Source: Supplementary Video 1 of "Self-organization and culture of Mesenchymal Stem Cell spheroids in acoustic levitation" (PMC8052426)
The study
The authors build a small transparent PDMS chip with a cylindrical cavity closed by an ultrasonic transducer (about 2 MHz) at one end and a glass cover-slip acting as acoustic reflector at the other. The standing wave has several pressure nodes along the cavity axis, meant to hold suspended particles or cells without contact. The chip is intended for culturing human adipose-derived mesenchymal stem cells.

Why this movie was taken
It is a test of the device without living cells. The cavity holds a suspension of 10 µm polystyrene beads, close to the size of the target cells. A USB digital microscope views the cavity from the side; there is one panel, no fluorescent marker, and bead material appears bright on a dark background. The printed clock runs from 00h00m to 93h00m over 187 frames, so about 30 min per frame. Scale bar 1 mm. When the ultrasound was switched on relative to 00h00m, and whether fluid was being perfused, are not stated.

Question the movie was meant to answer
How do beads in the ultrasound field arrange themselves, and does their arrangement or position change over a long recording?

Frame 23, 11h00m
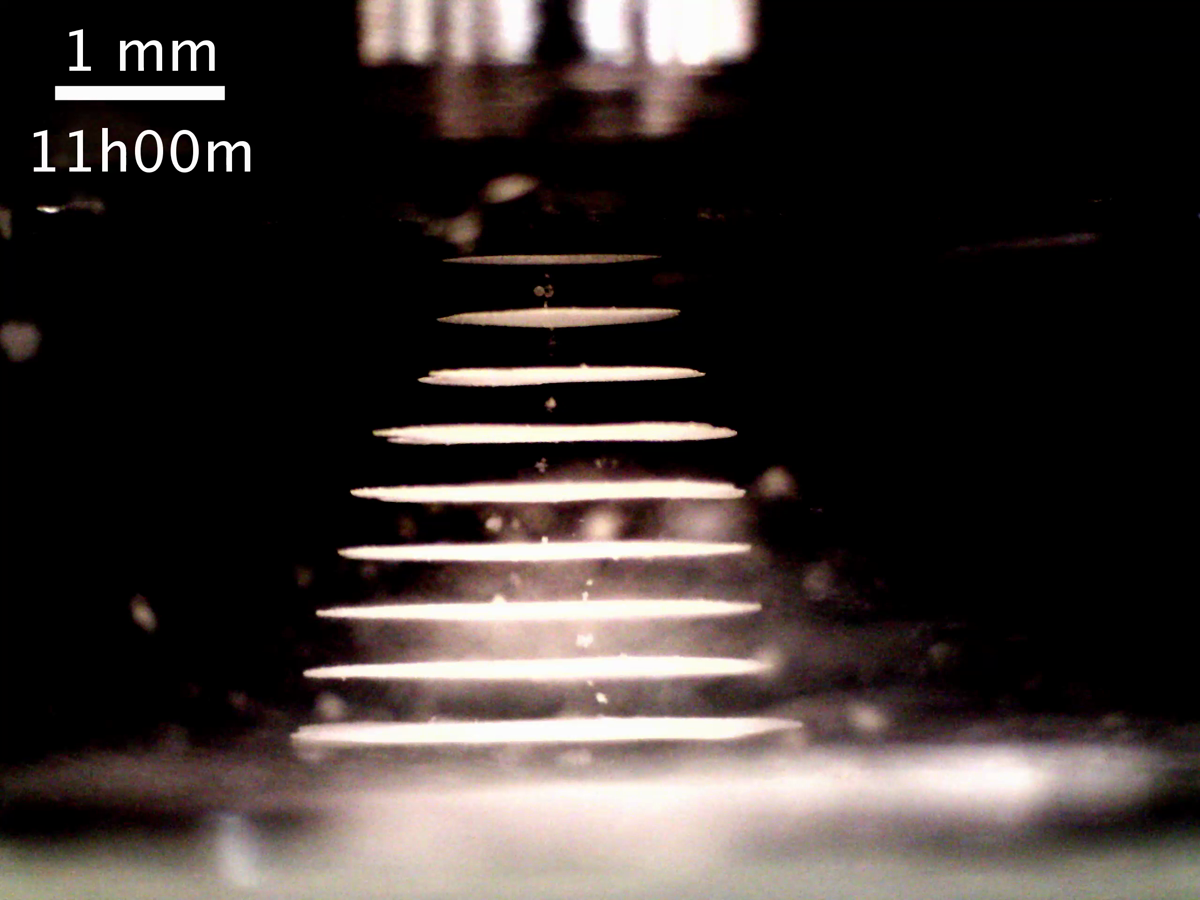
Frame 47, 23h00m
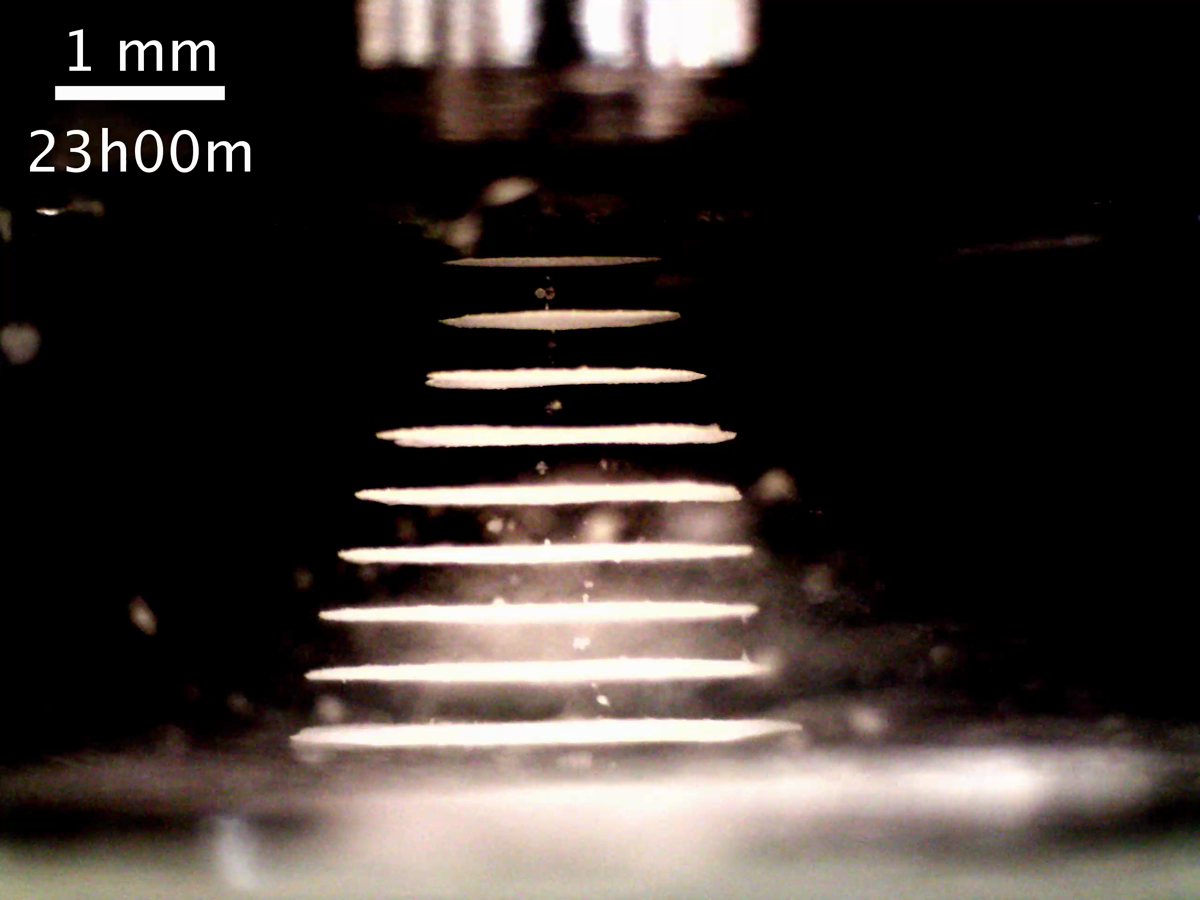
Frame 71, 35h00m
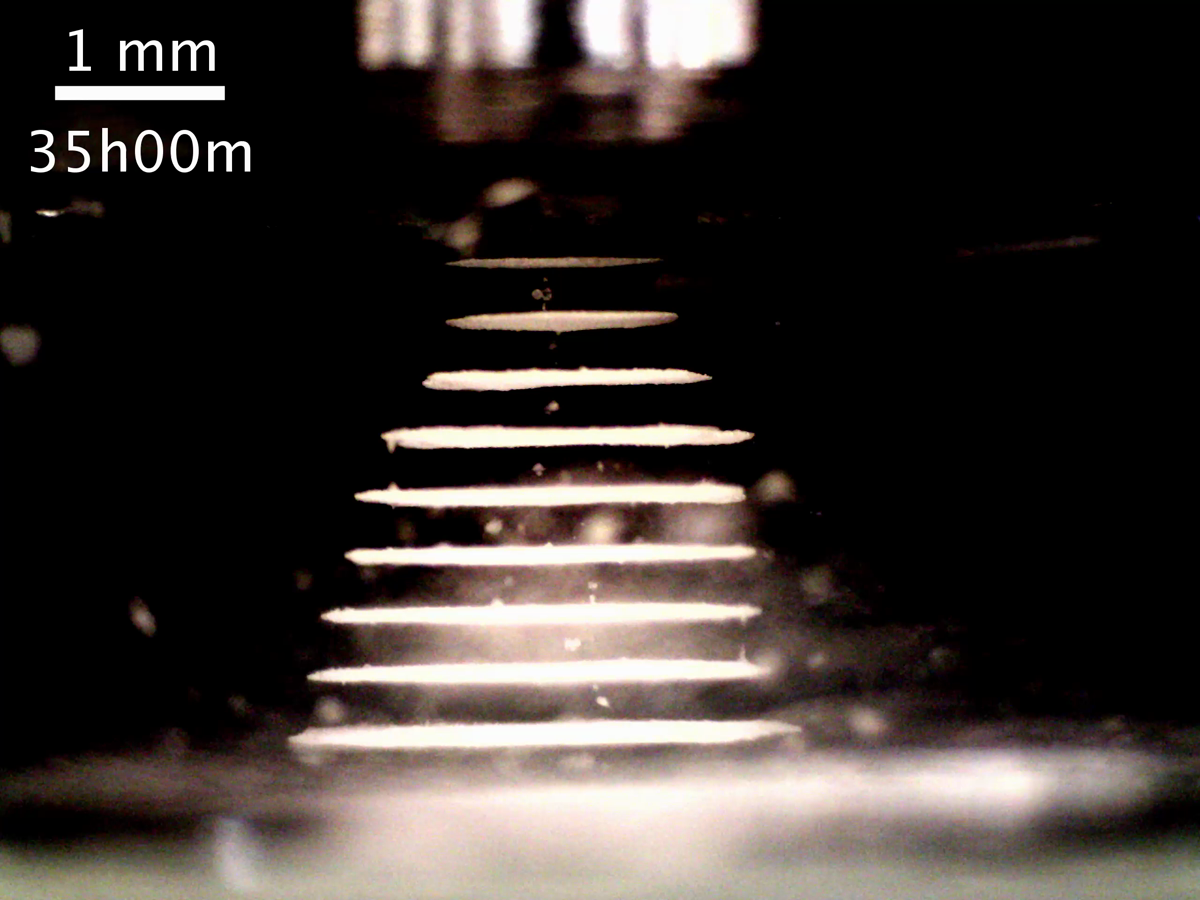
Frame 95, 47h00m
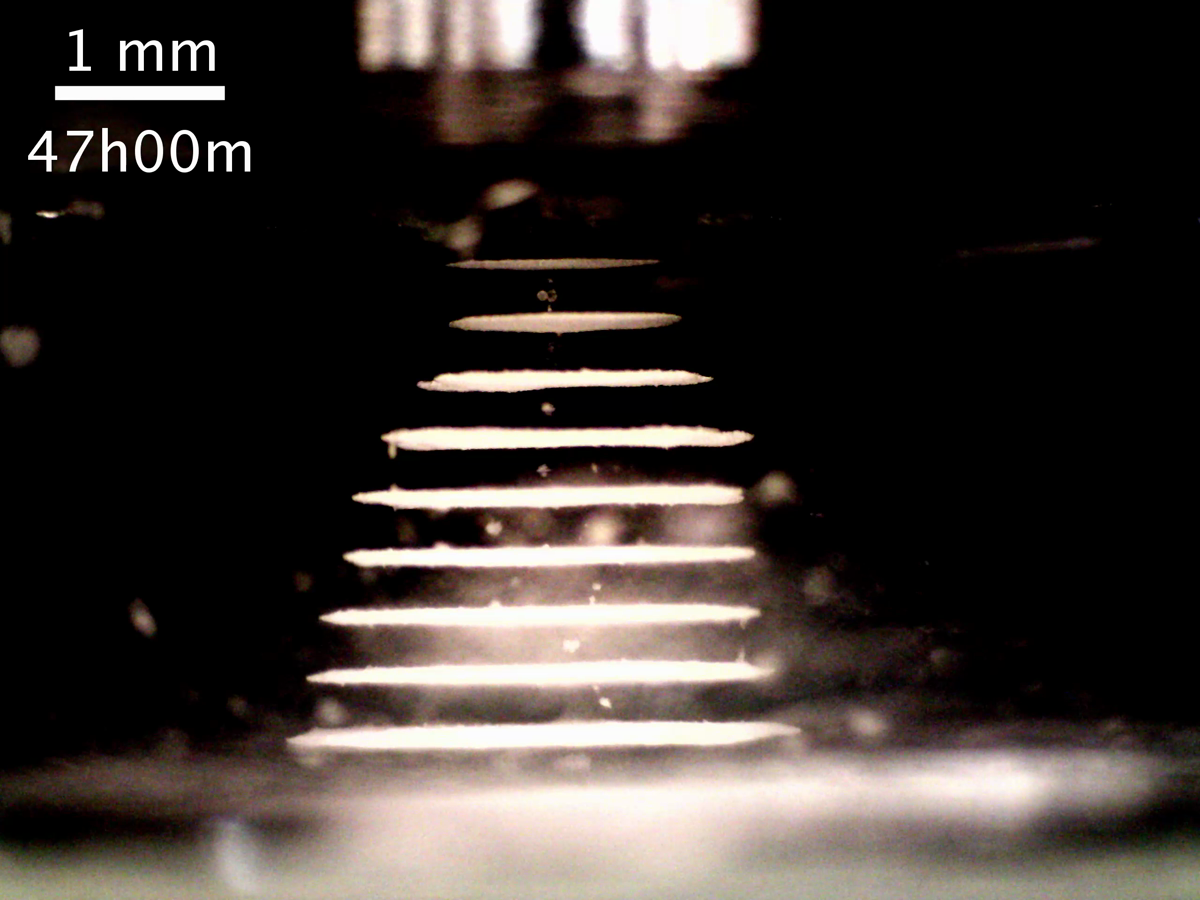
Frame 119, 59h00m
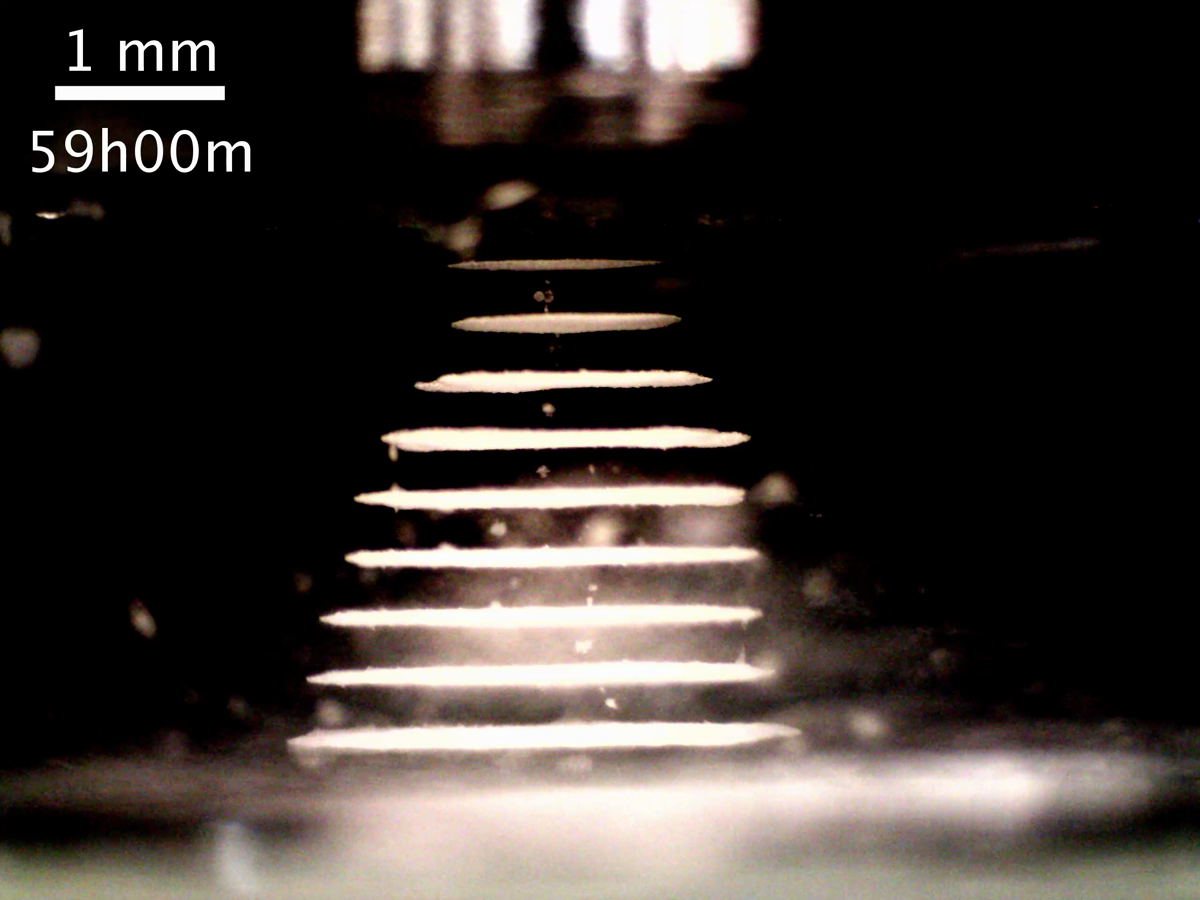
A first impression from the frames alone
A speck makes repeated slow excursions from one home position, then stops. Seen: until about 11h the speck sits near one lateral position, apart from a small early shift. It then moves roughly 0.07-0.1 mm toward the same side and returns, four times, with far points near 19, 34, 50 and 70h. It lingers at the home side between trips and stays there from about 82h. Neighbouring specks often move the opposite way and chip marks do not move, so the camera is not the cause. Inference: the roughly 15-20 h intervals do not fit a 24 h room cycle. The path could be one of three things: an orbit around the cavity axis seen edge-on, a bistable lateral trap, or a weak circulation that switches. An orbit would also explain opposed motion in neighbouring gaps and was not considered in the notes, although the pauses at one side fit a trap better. Slow flow between sheets would matter for nutrient exchange in culture.

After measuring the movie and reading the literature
Specks between levitated bead sheets slowly swing sideways
In a sound-levitation chip whose bead sheets stayed in place for 93 hours, one speck trapped midway between two sheets swung sideways by 0.05-0.12 mm and back four times, about every 15-20 hours, and the specks in other gaps wandered too, for an unknown reason.

What cannot be tested comes first: there is one bead recording, from the side, with no temperature or drive log. The cause of the motion is therefore open.

The motion is real. One speck in the seventh-eighth gap makes four left excursions, with far points at 18.5, 33.5, 51 and 71 h and legs of 54-116 um, while six chip marks stay within fractions of a pixel. The bead sheets keep their surface bumps in place, in line with the authors' claim of stability.

Several parts of the first reading do not hold. The speck is not at rest before 11 h. Dwelling at a home side is weak, as only some legs end slowly. It still drifts 16 um after 84.5 h, so a stop is not shown. Opposed motion is seen in 1 of the 2 adjoining gaps, and across seven neighbouring pairs four are opposed and three are not. The 6-7 and 5-6 specks share some timing with it, but none of seven correlations survives correction for multiple tests, and preferred periods range from 17.5 to 24.5 h and beyond. Coupling between gaps is a hint, not a finding.

All seven specks measured for height lie near mid-gap, where pressure antinodes should be. PDMS particles are known to gather there and the chip is PDMS. Chip debris is thus a fair guess, but the material is not identified. The small jitter suggests a trapped particle with a moving resting place (inference). A slow shift of the lateral field is my leading account at about 45%. A slow orbit seen from the side is second: height, size and contrast change with lateral position, more than the sheet tilt explains, but not in the quarter-cycle manner that would show an orbit. Weak flow, independent wander and a two-place trap remain possible.

In both cell movies that can be tested, all nine tracked mid-gap specks wander by 24-112 um in about a day. Contracting cell layers may contribute there, and none shows a repeated swing, as the records are too short.

Figures 1-3, Figure S1, the supplement and the read text do not mention it. The nearest opened papers explain antinode trapping and frequency-dependent lateral fields. What remains new is small: day-scale lateral wander of antinode debris beside fixed sheets. It warns that the lateral field or flow may not be constant over days; it does not show nutrient flow. A bottom view with temperature and frequency logs would decide.

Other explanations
ORBIT SEEN EDGE-ON, about 28%. For: smooth path without firm dwells; a small satellite in gap 5-6 merges with the larger speck's outline and reappears. Apparent area (r 0.72), contrast (0.74) and height (-0.91) follow x, and the height slope (-0.049) is steeper than the sheet tilt (-0.012 to -0.016): the path is not simply parallel to the sheets, or the uneven background biases the measure. Against: no quadrature signal (height r -0.20, area 0.06, contrast -0.05), but a level camera could not see it; sheets do not rotate.
INDEPENDENT SLOW WANDER of each trapped speck, about 12%. For: differing periods and no corrected coupling. Against: four similar swings of one speck and timing shared with 5-6 and 6-7.
WEAK OR SWITCHING FLOW, about 8%. About 6 nm/s is very slow for streaming; perfusion in this run is unstated.
BISTABLE TRAP, about 5%: one-peaked histogram, no steady dwell; three legs end slowly, which is mildly for it.
IMAGING ARTEFACT, about 2%: chip marks still; brightness r -0.33 and camera height r -0.38 with the speck, too weak to explain 10-19 px.
24 H CYCLE: disfavoured for 7-8 (power 0.17 against 0.59), not excluded for 4-5L and 1-2.

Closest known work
Nearest for location: PMC3706277 (opened), PDMS particles collect at antinodes; no long-term lateral motion in the passages read. Nearest for mechanism: PMC6266922 (opened), lateral resonances make the field depend on frequency, resonance varies with temperature; no slow swing at fixed drive in the passages read. Abstracts only: PMC10757468 (oil droplets off resonance), PMC6952793 (simulated rotation). Source PMC8052426 (opened): stability only. LEFT AS NEW: day-scale lateral wander of antinode specks, repeated four times in one speck, beside fixed bead sheets. Eight searches (not nine as first stated) found no such report.

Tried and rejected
Camera drift and brightness. Sheet rotation. Depth by quadrature: nothing, but insensitive. Two-place trap: not supported. A general rule of opposed neighbours: 4 of 7 pairs negative, rejected. One chirped sine: R2 0.77, with second harmonic 0.79; the fitted period falls from 21 to 16 h then rises, so steady lengthening is also not secure. Automatic satellite track failed after about 44 h and is discarded. An earlier 150-surrogate p of 0 for 6-7 came from randomising that trace; randomising 7-8 gives 0.043, and the weaker value is used.

